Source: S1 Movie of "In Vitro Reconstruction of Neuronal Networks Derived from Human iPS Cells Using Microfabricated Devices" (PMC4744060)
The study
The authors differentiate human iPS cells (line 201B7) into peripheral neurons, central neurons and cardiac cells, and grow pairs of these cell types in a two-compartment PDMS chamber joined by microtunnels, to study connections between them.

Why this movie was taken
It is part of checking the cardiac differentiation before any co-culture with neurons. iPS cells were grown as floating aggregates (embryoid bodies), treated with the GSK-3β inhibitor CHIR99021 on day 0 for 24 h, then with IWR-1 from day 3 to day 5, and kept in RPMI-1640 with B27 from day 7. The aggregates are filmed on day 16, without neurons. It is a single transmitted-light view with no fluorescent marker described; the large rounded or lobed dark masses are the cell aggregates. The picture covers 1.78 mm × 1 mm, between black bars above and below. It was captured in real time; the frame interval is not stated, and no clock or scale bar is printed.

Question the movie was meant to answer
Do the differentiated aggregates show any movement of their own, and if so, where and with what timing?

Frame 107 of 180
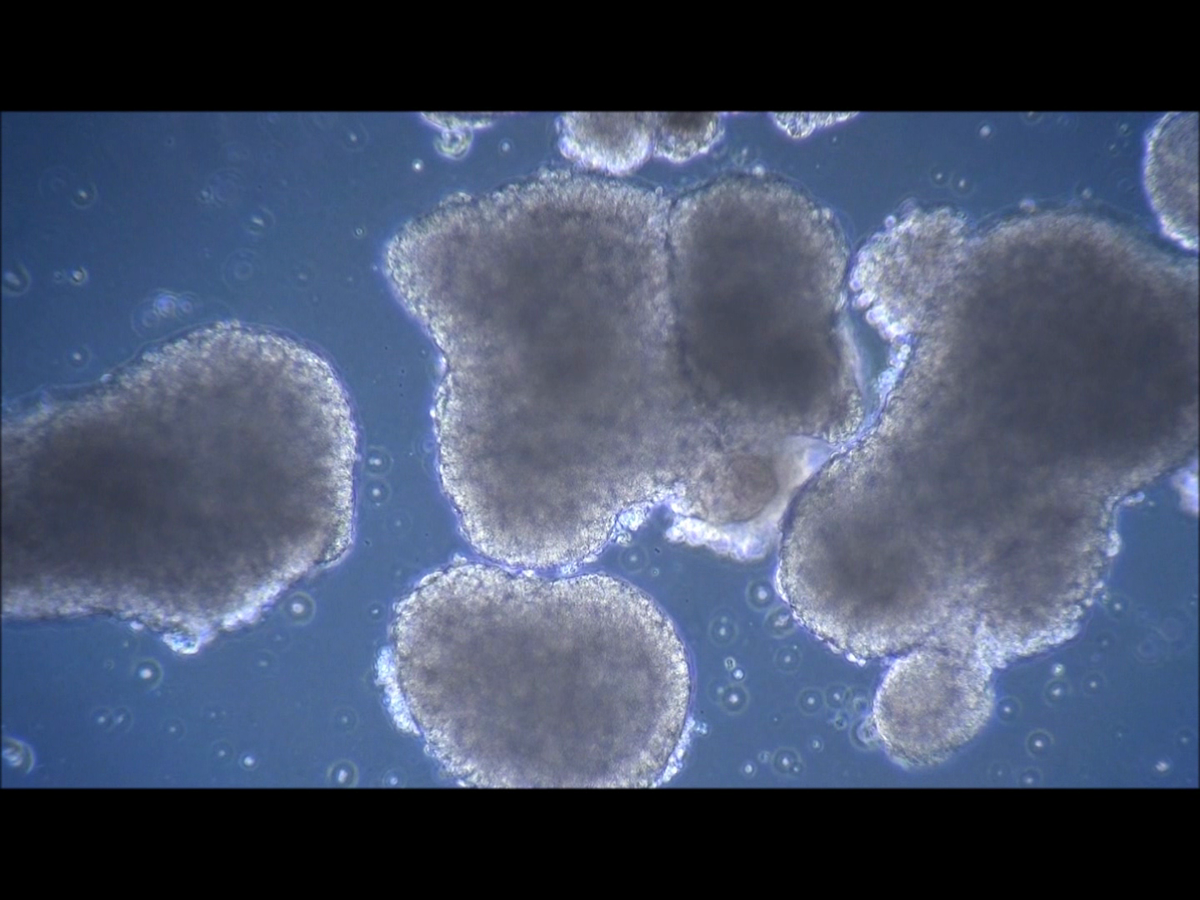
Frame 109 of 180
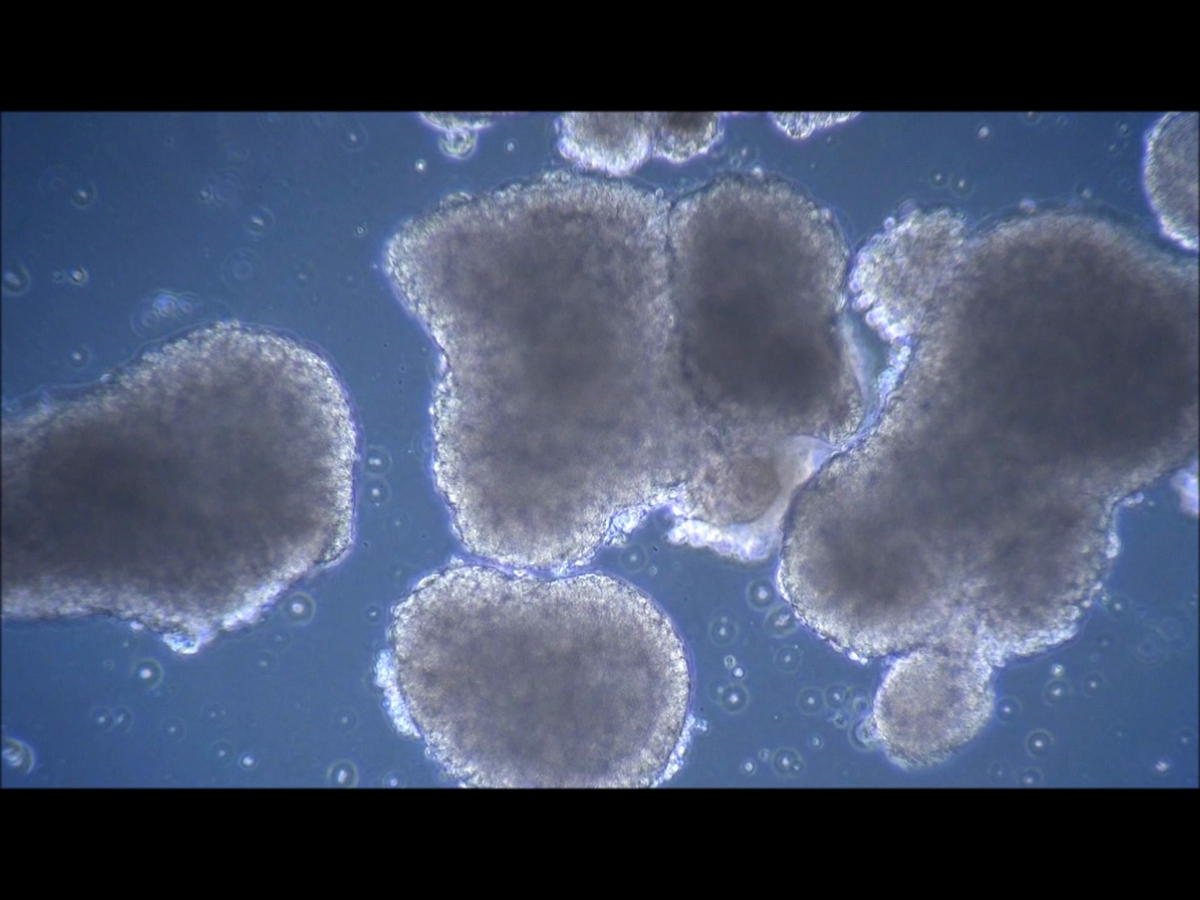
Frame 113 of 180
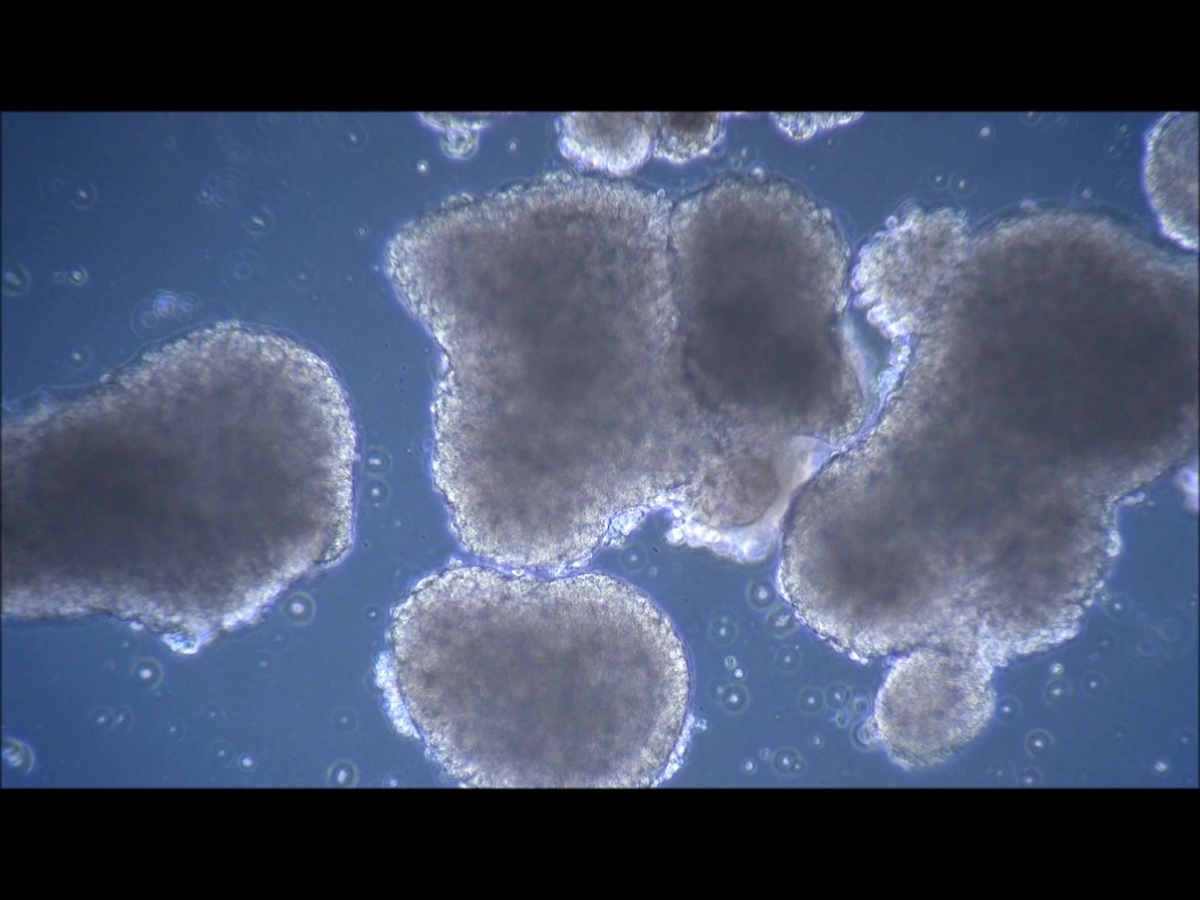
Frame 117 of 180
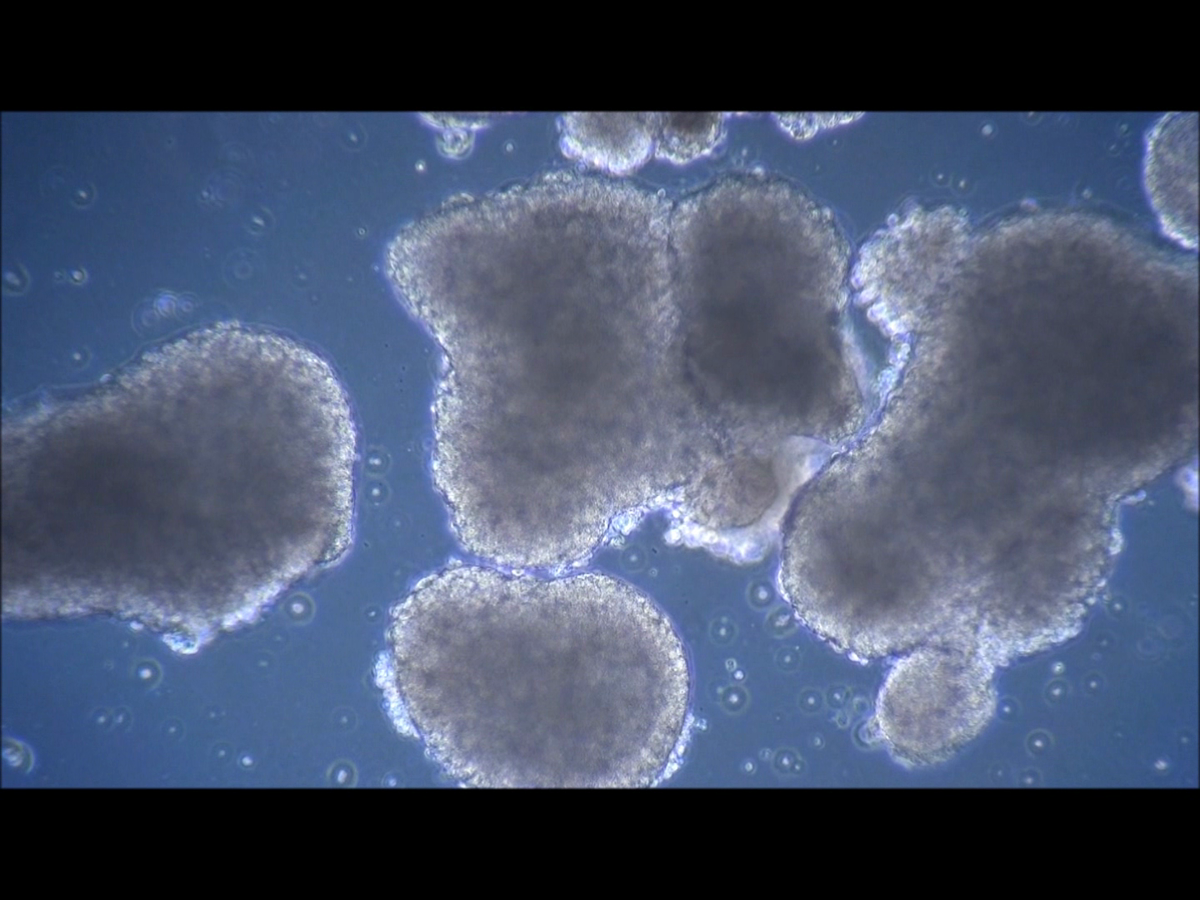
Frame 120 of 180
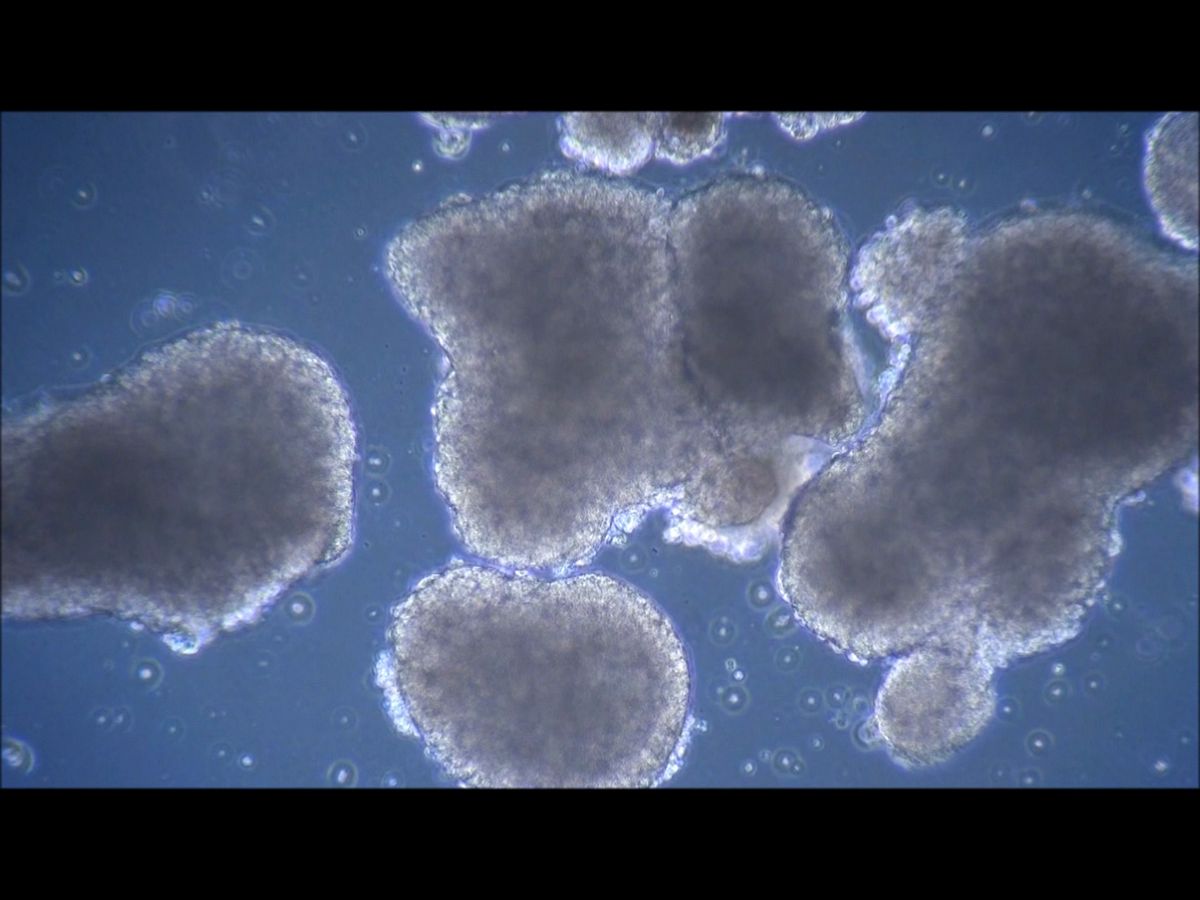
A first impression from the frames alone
The central mass has a fixed leading site and a long delay before the main body follows. In both contractions that start within the film, the cells under the basal lobe slide about 10 to 12 µm toward the large mass (from about frames 105 and 174). The main lobe jumps only two to three frames later. During the first contraction these cells also begin easing back by frame 113, while the lobe above them is still moving, so the first region to move is the first to let go. The leading and following regions are only about 150 to 300 µm apart on the stated field width. The frame interval is unknown. If it is an ordinary video rate of 10 to 30 frames per second, the delay would be roughly 70 to 300 ms, giving an apparent spread of only a few millimetres per second or less. Well-coupled cardiomyocyte sheets usually conduct at centimetres per second. The inference is a weakly coupled or narrow bridge between a small pacing region and a larger driven mass, like a delay junction. A mechanical lag is the main alternative.

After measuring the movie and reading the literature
Beating aggregate moves in a fixed order
In both contractions that begin within the film, one aggregate of stem-cell-derived heart tissue starts moving at a small flap and neighbouring lobe and about 1.3 frames later in the lower main lobe; whether this short lag is electrical or mechanical cannot be told from this movie.

What cannot be settled comes first: there is no voltage, calcium or junction staining for this aggregate, and its frame rate is not given. The cause of the lag is therefore untested.

What is seen: the central mass begins two contractions within the film, at frames 105-106 and 173-174. In 2 of 2, a flap of loose cells under the basal lobe has moved 3.5-4.3 px (5-6 um) while the lower main lobe is still almost at rest. Of 129 tracked points in the lower main lobe, 129 and 128 start after the flap's median. Onset maps of the two beats correlate at 0.72. The left aggregate is still, and three lone beats of the large neighbour barely move the flap.

Several measurements go against the first description. The lag is 1.2-1.7 frames, not 2-3. The flap is not the only leader: scaled to its own amplitude, the dark lobe rim starts level with it in one beat and before it in the other. The lag grows step by step through the mass, with no jump at the neck of the basal lobe, and the basal lobe itself trails the flap. The flap's sideways motion eases early, but its total displacement halves at frame 121 against 122 for the main lobe, in the one beat where relaxation can be seen.

The main lobe moves opposite to the flap, which suggests a contraction of its own. A further test weakened this: its lower part mostly rotates, without shortening, so it may be swung like a lever. On the other hand, the lower aggregate, which turns as a rigid body, follows the main lobe within 0.1 frame, so passive transfer is fast. I favour ordinary sequential activation (about 52%) over a mechanical lag (about 35%); a special delay junction is unlikely (about 8%).

In the paper's second movie, one other day-16 aggregate shows calcium rising first at its lower end in 3 of 3 upstrokes, with little motion. Ordered spread therefore occurs in this preparation, but that does not test the lag here. The third movie is too coarse.

If S1 shares the 30 frame/s of S2's file, the lag is about 40-55 ms. That exceeds the under 15 ms typical of early clusters and is below the 102 ms step across a fibroblast spheroid. The source text and Fig 6 report beating and calcium oscillations but no order. This is a small new case of a known kind.

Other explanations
1. Mechanical: the flap/dark lobe/right-middle part contracts first or more freely and swings the lower main lobe as a lever once force has built up; excitation could be simultaneous. About 35%. For: mostly rigid rotation without shortening in the lower lobe, graded lags. Against: rigid bodies in contact follow within 0.1 frame; residual non-rigid deformation of about 2 px rms shows some local deformation.
2. Delay junction or narrow weak bridge at the basal lobe (first reader). About 8%. For: partial step in the upper band, 106.37 to 106.93 and 174.50 to 175.42. Against: dark lobe starts with the flap; no step at the neck; the basal lobe itself lags the flap by 0.8-1.0 frame; middle-band tissue on both sides of the seam starts together.
3. Flap pulled by the large mass. Under 2%: its lone beats barely move the flap (3 of 3), and beat 2 has no large-mass beat.
4. Codec or timing artefact. Under 3%: same order in both beats, sub-pixel motion resolved.
5. Stage drift: excluded by the still left aggregate.

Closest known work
Nearest: PMC5929561 (opened, passages): fused cardiac spheroids; voltage crosses fused myocyte spheroids within 20 ms, with a step delay of 102 +/- 27 ms across a fibroblast spheroid versus 5.9 ms across a myocyte one. Same: lag between parts of a composite aggregate. Different: voltage, built tissue, known cause.
PMC4700458 (opened, passages): early hESC cardiac clusters activate typically in under 15 ms, smoothly; ours would be longer if 30 frame/s holds.
PMC5339708 (opened, passages): monolayers with a stable pacing source over 20 min; 35 mm/s at day 18. Same: fixed leading site. Different: monolayer, electrodes, faster.
PMC6610482 (opened, passages): narrow-to-wide patterns delay or block conduction at high pacing rates; engineered and paced.
PMC3123623 (opened, passages): fibroblasts between myocytes add 3-11 ms.
PMC8313529 (abstract only): mechanical communication between spheroids.
Left as new: only that this particular unsorted, lobed iPS aggregate shows a repeatable motion order with a lag of about 1.3 frames.

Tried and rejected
Flap as sole leading site: rejected. Lag of 2-3 frames: measured 1.2-1.7. Opposite motion as proof of active contraction: withdrawn after the rigid-motion fit. Step at the neck: not found. Driving by the large mass: rejected. The 10% threshold was noisy in low-amplitude rims and was not used. Frame rate from the file: not available. S2 order as a motion artefact: shifts too small. In S2 the middle and upper left barely differ in the large-region test, so only lower-end-first is kept. S3: too coarse.

